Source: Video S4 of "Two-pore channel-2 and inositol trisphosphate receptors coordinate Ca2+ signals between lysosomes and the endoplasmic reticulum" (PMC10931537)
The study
The authors ask whether calcium release channels on lysosomes (TPC2) and on the endoplasmic reticulum (IP3 receptors) influence one another, using cell-permeable TPC2 activators and photoreleased IP3 in cultured cells.

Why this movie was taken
It is one of a set comparing IP3 release alone or with TPC2 activators. HEK-293 cells carry the calcium dye Cal-520 (green, brighter when cytosolic calcium rises), caged IP3 (ci-IP3) and the slow calcium buffer EGTA. Caged IP3 is released by a 1 s, 405 nm flash, here probably with TPC2-A1-N (30 µM). Imaging is TIRF, penetration about 140 nm, so signal comes from near the coverslip. Acquisition was about 50 frames per second; the printed clock runs 0 to 67 s. The flash time is not given. Single panel, several cells. Scale bar 10 µm.

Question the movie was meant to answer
Does cytosolic calcium change after this stimulation, and if so where, when and how far across each cell?

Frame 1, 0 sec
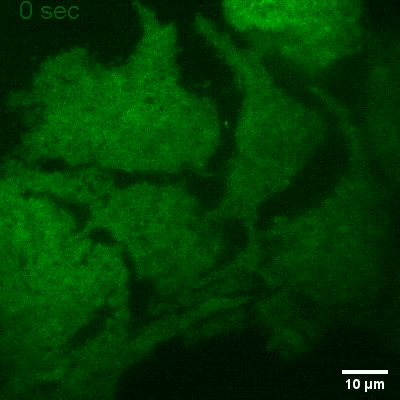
These HEK-293 cells appear to be at rest, with no localised calcium release under way. Pumps in the plasma membrane and ER hold cytosolic calcium near 100 nM, while the ER and the acidic lysosomes store far more. IP3 receptors, clustered in the ER membrane, open when they bind both IP3 and calcium, so calcium from one channel can recruit its neighbours. A cluster opening together produces a brief local puff, and enough clusters together can start a cell-wide wave. EGTA, too slow to stop signalling within a cluster, captures calcium diffusing between clusters and so favours separate puffs. The flash will uncage IP3. TPC2-A1-N, if present, biases TPC2 toward calcium permeability, and the lysosomal calcium it releases might prime nearby IP3 receptors.

Cal-520 gives each flattened cell a diffuse, finely mottled signal, with no discrete hot spot or wavefront in the cells, including the lower-left cell in the close-up. The brighter cell at the upper edge could have higher calcium, but more dye or closer adhesion would look the same in TIRF, so each cell is best compared with its own baseline. One frame cannot show whether the flash or the activator has already acted.

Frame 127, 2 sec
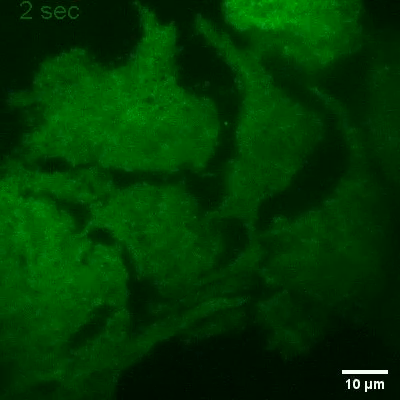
The cells stay at their resting calcium level: over these two seconds Cal-520 neither rises across any cell nor brightens at a discrete site, and the bright cell at the upper edge keeps its lead without gaining. IP3-receptor puffs typically last tens to a few hundred milliseconds, so a brief one could escape sampled frames, but there is no sustained release or spreading wave. If the TPC2 activator is already present, any lysosomal calcium leak is too small, too deep for TIRF, or too well captured by EGTA to lift the signal near the coverslip.

A "#" appears briefly beside the clock at about 2 s and probably marks the uncaging flash, though its meaning is not stated. If so, the preceding stretch is the cells' baseline, and freed IP3 has only just begun to bind its receptors. The unchanged signal at this point would not yet mean that they failed to respond.

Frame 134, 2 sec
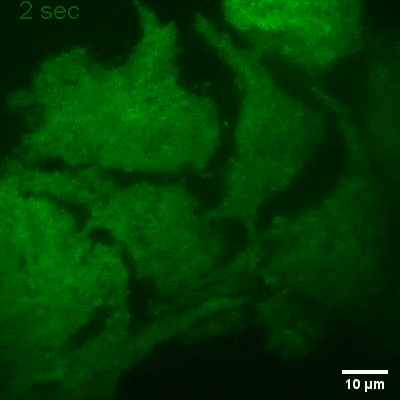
The cells still show no clear calcium release. Cal-520 stays diffuse in every cell, with no new hot spot and no front crossing a cell. The large cells on the left look at most marginally and evenly brighter, which is no more than flicker and lacks the focal start expected of an IP3-receptor cluster opening.

Less than a second has passed within the same clock reading. If the "#" did mark the 1 s flash, uncaging may only just be finishing. IP3 receptors need several IP3-bound subunits plus calcium before they open, and in other cells the first puffs follow weak uncaging after a delay of a fraction of a second to seconds. The quiet therefore fits either a latent period or too little IP3 so far, and it cannot yet separate them. It also gives no sign that TPC2 activation, if present, has triggered immediate release near the coverslip.

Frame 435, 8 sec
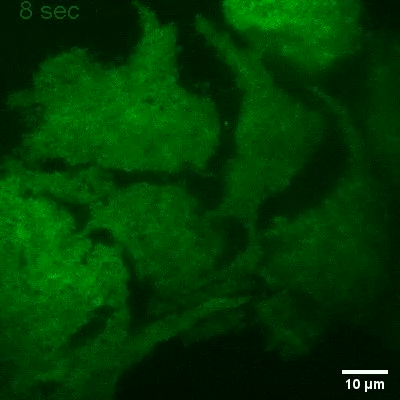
Freed IP3 now starts local calcium release in most of the cells, within about a second of the "#", which therefore probably marks the flash. At about 3 s a puff roughly 2.5 µm wide more than doubles Cal-520 at the right end of the cell below the upper-left one, and it is over within a quarter of a second. Smaller puffs follow in the upper-left, lower-right and bright upper cells and in the thin process beside the elongated middle cell, and a larger one appears at 5 s in the thin strand bordering the lower-left cell. Such brevity is expected of IP3-receptor clusters: puffs in HEK cells average about 30 ms at half height (PMC6127726). One exception is the left tip of the upper-left cell, which stays raised for about 2 s and then drops abruptly, as if its channels kept reopening.

The lower-left cell also brightens as a whole from about 3.5 s, reaching about 6% above its start by 8 s while most neighbours stay flat. The rise covers the cell fairly evenly and stops at its border, so a modest cell-wide calcium rise is more likely than local adhesion, though TIRF cannot exclude the latter. EGTA probably keeps the puffs apart, since no front forms. A TPC2 contribution cannot be told apart here.

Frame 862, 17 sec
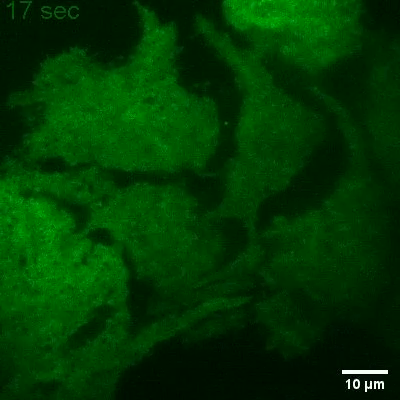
IP3-receptor clusters keep releasing calcium as scattered puffs in several cells, though none grows into a wave. At 9 s Cal-520 flares in the middle of the lower-right cell, and at about 10 s in the thin process beside the elongated middle cell; each is gone within a quarter of a second. A site at the lower-right cell's lower-left border fires at about 10 and 14 s, as it did at 4 and 8 s. From 14 to 16 s a spot in the left part of the upper-left cell fires in two bursts, raising its signal by about half. Return to the same places fits anchored clusters: in HEK cells, puff sites stay put for many minutes (PMC5702060).

The lower-left cell continues its cell-wide rise to about 9% above its start by 13 s, then levels off. Because its neighbours dim slightly, its signal relative to theirs still creeps up. A low calcium plateau, with leak balanced by SERCA and plasma-membrane pumps, would explain this; closer adhesion remains possible. EGTA probably keeps open sites from recruiting one another. Nothing here separates lysosomal from ER calcium.

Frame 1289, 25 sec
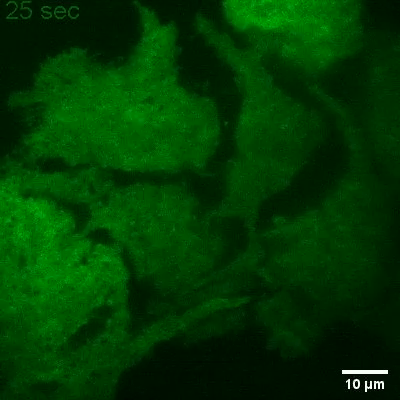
After a sparser spell, the upper-left cell picks up again and becomes the most active. From 17 to 21 s only a few small puffs appear. At 22 s one spot at its lower edge fires; later in the same second Cal-520 brightens together in two separate patches, one inside the cell's right half and one near its lower edge, and both vanish within about a third of a second. The lower-edge patch fires again at 25 s. At about 24 s the thin strand bordering the lower-left cell brightens for roughly half a second and a weak puff appears in the elongated middle cell. No front crosses any cell, as expected if EGTA catches calcium before it reaches distant clusters.

A different kind of signal begins at about 23 s, deep inside the upper-left cell: a spot only about 1.5 µm wide, at a fixed place, that flickers on and off from one tenth of a second to the next. Rapid flicker at one place argues for channels opening and closing rather than a drifting organelle, perhaps one or a few IP3 receptors, but lysosomal TPC2 or a surface channel would look alike. The lower-left cell keeps its raised level.

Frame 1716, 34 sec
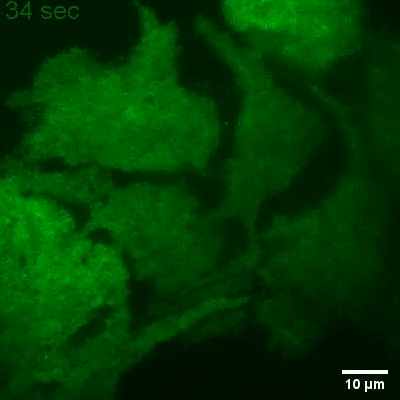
Local release is now at its densest, led by the upper-left cell and joined strongly by the lower-left one. At the upper-left cell's lower edge two neighbouring sites, about 5 µm apart, take turns: the left one flares at 26 to 27 s over about 3 µm and fires more weakly again at 27 and 31 s, while the right one fires repeatedly from 28 to 30 s. Deep inside the cell the small spot keeps flickering at its fixed place.

The lower-left cell fires in its right-hand lobe, first at 29 s near the dark cleft, then at a site higher in the lobe from 30 to 33 s. There Cal-520 rises by about half, and the first event lasts over a second, longer than a typical puff, so several openings probably overlap. These events show real calcium release in this cell, which makes a calcium cause for its raised level more likely. In the cell between these two, the spot that fired at 3 s stays modestly raised from 29 to 31 s, as if channels there leak slowly. A repeating set of fixed sites fits anchored IP3-receptor clusters that open, close and recover. EGTA still appears to prevent a wave, and a TPC2 contribution cannot be separated from the ER's.

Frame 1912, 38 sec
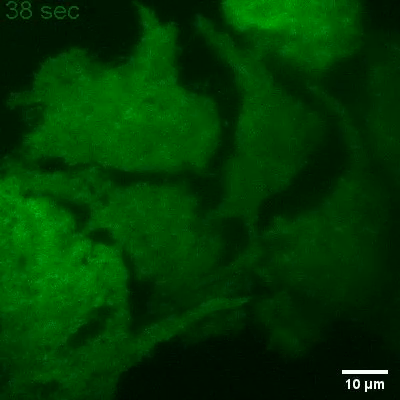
Puffs become fewer, but the upper-left cell still fires locally. At 36 s Cal-520 brightens over a few micrometres at its lower edge and is gone within a quarter of a second. The site lies about 8 µm to the right of the one that fired at 27 and 31 s and matches a third one that fired at 22 s, so several release sites line this edge rather than one rhythmic cluster. A small puff also occurs in the cell below.

The lower-left cell's lobe, next to its dark cleft, brightens weakly from 34 to 35 s and fades over about a second. That is slower than a single puff and could be overlapping weak openings. The deep spot in the upper-left cell flickers on without moving, more weakly than around 30 s. Such long activity at one place points to a few channels that stay supplied with their trigger, though Cal-520 cannot say whether the ER, a lysosome or the outside supplies the calcium.

No signal spreads.

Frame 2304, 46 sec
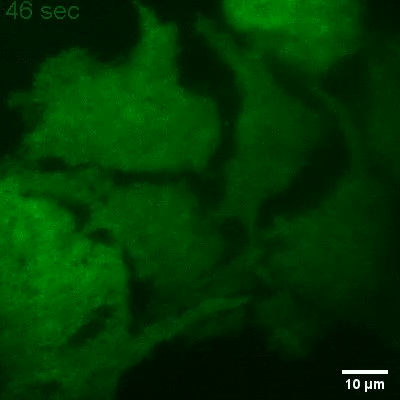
The upper-left cell produces one of the strongest local releases of the movie. From about 42 to 43 s Cal-520 roughly doubles over 3 µm in its upper process, rising and dipping in several peaks within a second before returning to baseline. Multiple peaks fit repeated opening of one IP3-receptor cluster, and a narrow process leaves calcium little room to dilute. Although intense, the signal does not run down into the cell body, probably because EGTA captures it.

Release elsewhere is smaller. The left site on the upper-left cell's lower edge fires briefly at 40 s. Puffs also appear at 42 and 43 s on the two sides of the small gap between the lower-left cell and the cell beside it. At 45 s, several sites in the upper-left cell fire within half a second, one of them inside the broader patch near the flickering spot. That patch is therefore not only dye-rich structure but also holds or lies beside a release site. The small spot itself flickers on.

Whole-cell Cal-520 is dimming in all the cells and fine detail is softening, so some loss of small puffs may be focus or bleaching rather than less IP3. Nothing identifies a TPC2 contribution.

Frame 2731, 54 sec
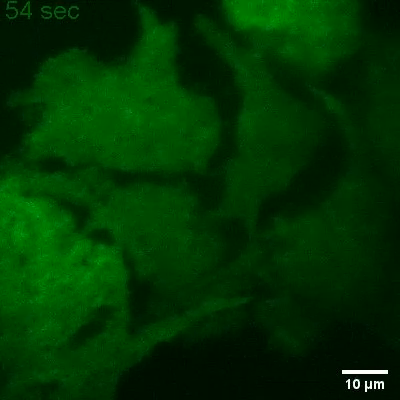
Calcium release continues at a lower rate at scattered, mostly familiar sites, and the thin process beside the elongated middle cell fires again. At 54 s Cal-520 brightens over a few micrometres of that process, which also puffed at about 10 s, while its neighbours stay flat. An IP3-receptor cluster opening there fits better than a change in illumination, and the narrow process would hold little volume to dilute the calcium.

In the upper-left cell, puffs occur in its right half at about 46 s, within the broad patch at 48 s and at the left lower-edge site at 51 s. The upper tip of the elongated middle cell fires at 47 and 48 s, and the strand bordering the lower-left cell brightens several times between 47 and 54 s. The fixed deep spot still flickers, so the brief flash there at 53 s is one of many. The lower-left cell shows no strong focal event and dims less than its neighbours.

IP3 therefore probably persists about 50 s after the flash, or the clusters remain primed, but sites still fail to recruit one another, as expected with EGTA. TPC2's part stays unresolved.

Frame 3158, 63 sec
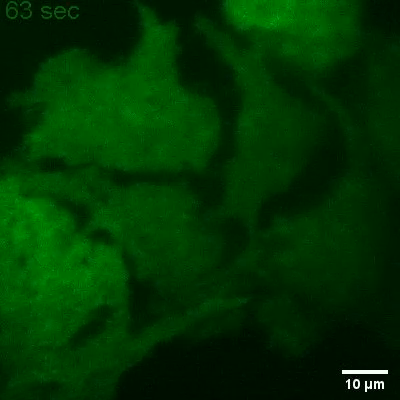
The thin process beside the elongated middle cell did release calcium, in two bursts, and that release has now ended. After the first brightening at 54 s its Cal-520 signal dips, rises again at 55 to 56 s and is back at baseline by about 57 s, while the process keeps its place. Two separate bursts with a return to baseline favour repeated opening of an IP3-receptor cluster over a dip into the TIRF layer.

The upper-left cell keeps firing at known sites. The broad patch deep inside puffs at 57 s and again for about half a second at 61 s, and the left lower-edge site fires at 61 s, its sixth clear event. One weak puff appears in the lower-right cell at 58 s. The small spot nearby the patch, which had flickered at one place since 23 s, falls silent at about 62 s and its signal drops to a steady low level. A long run of flicker with a sharp end fits one or a few channels finally closing better than gradual bleaching.

These sites still do not recruit one another, and nothing separates a TPC2 contribution from IP3-receptor release.

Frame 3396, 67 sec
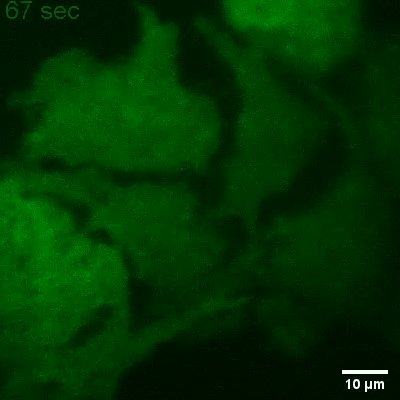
The cells are nearly quiet at the end, but one more clear puff occurs. At 64 s Cal-520 brightens by about two thirds over a few micrometres of the thin strand bordering the lower-left cell, and the signal is gone within about a third of a second. Elsewhere no focal event stands clear of noise: the lower-left cell's mottling is too weak to count as release, the small deep spot in the upper-left cell stays silent, and the thin process beside the elongated middle cell remains at baseline.

Falling IP3, as it is broken down, would fit the sparser firing since the peak around 30 s. Dimmer Cal-520 and softer detail late in the recording would also hide weak puffs, and a gap of a few seconds does not show that signalling has stopped.

Over the whole movie, release began within about a second of the probable flash and occurred in most cells, most often in the upper-left one. It stayed within a few micrometres apart from the lower-left cell's modest overall rise, and it never became a wave, as expected with weak IP3 and EGTA. Whether TPC2 made these sites more active needs the comparison with IP3 alone.

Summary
IP3 opens clustered IP3 receptors in the ER, and the calcium they release can recruit neighbouring clusters. EGTA hinders that spread, while pumps restore rest. TPC2, if activated, could add lysosomal calcium. The cells show no focal release before a "#" at about 2 s, which probably marks the flash. Puffs begin within a second of it and appear in most cells, usually lasting under a quarter of a second and reaching 2 to 3 µm. They thin out around 17 to 21 s, peak near 30 s, led by the upper-left cell's lower edge and the lower-left cell's right-hand lobe, and then decline. One of the strongest is in the upper-left cell's upper process at 42 s; the last clear one is in the thin strand at 64 s. A small fixed spot in the upper-left cell flickers from 23 to 62 s. The lower-left cell also brightens as a whole from about 3.5 s. No wave forms. Falling IP3 could explain the late decline, but dimming Cal-520 and softening detail after about 36 s would also hide weak puffs.

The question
Yes: cytosolic calcium changes after the probable flash. Counting one frame in six gives about 120 focal events at roughly 60 sites, none in the 2 s before the "#"; many brief puffs must have been missed. Nearly half are in the upper-left cell. They stay within a few micrometres and no front crosses any cell. The lower-left cell's rise, about 9% by 13 s, ends at its own border and is probably calcium, with closer adhesion still possible. In four companion recordings from the study the same mark also precedes the puffs, and this field gave roughly two to four times as many in the first 32 s. That suggests stronger activity here, but it is one field each and I cannot say which treatment each one shows. Cal-520 cannot distinguish lysosomal from ER calcium. TPC2-A1-N has also raised calcium in cells lacking TPC channels (PMC12446622), so TPC2's part needs IP3-alone, activator-alone and TPC2-knockout controls.

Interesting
1. The upper-left cell's lower edge holds at least three sites, 4 to 8 µm apart, that fire at different times (22 and 36 s; 22 to 30 and 45 s; 27, 31, 40, 51 and 61 s). I am fairly sure the sites are fixed and repeat, as puff sites do in other HEK cells (PMC5702060), but not of any rhythm. Full-rate traces with tagged IP3 receptors and a lysosome marker would show whether active sites lie beside lysosomes.

2. One spot about 1.5 µm wide flickers for nearly 40 s and then stops abruptly. It may be one or a few channels gating repeatedly, in the ER, a lysosome or the surface membrane; my confidence in channel flicker is moderate, in its identity low. Removing outside calcium, blocking IP3 receptors or knocking out TPC2 would separate these.

3. The lower-left cell climbs from about 3.5 s and stays bright relative to its neighbours to the end. A calcium leak balanced by pumps is likelier than closer adhesion, because the rise follows the flash and covers the cell; my confidence is moderate. A calcium-insensitive dye or ratiometric indicator would test it.

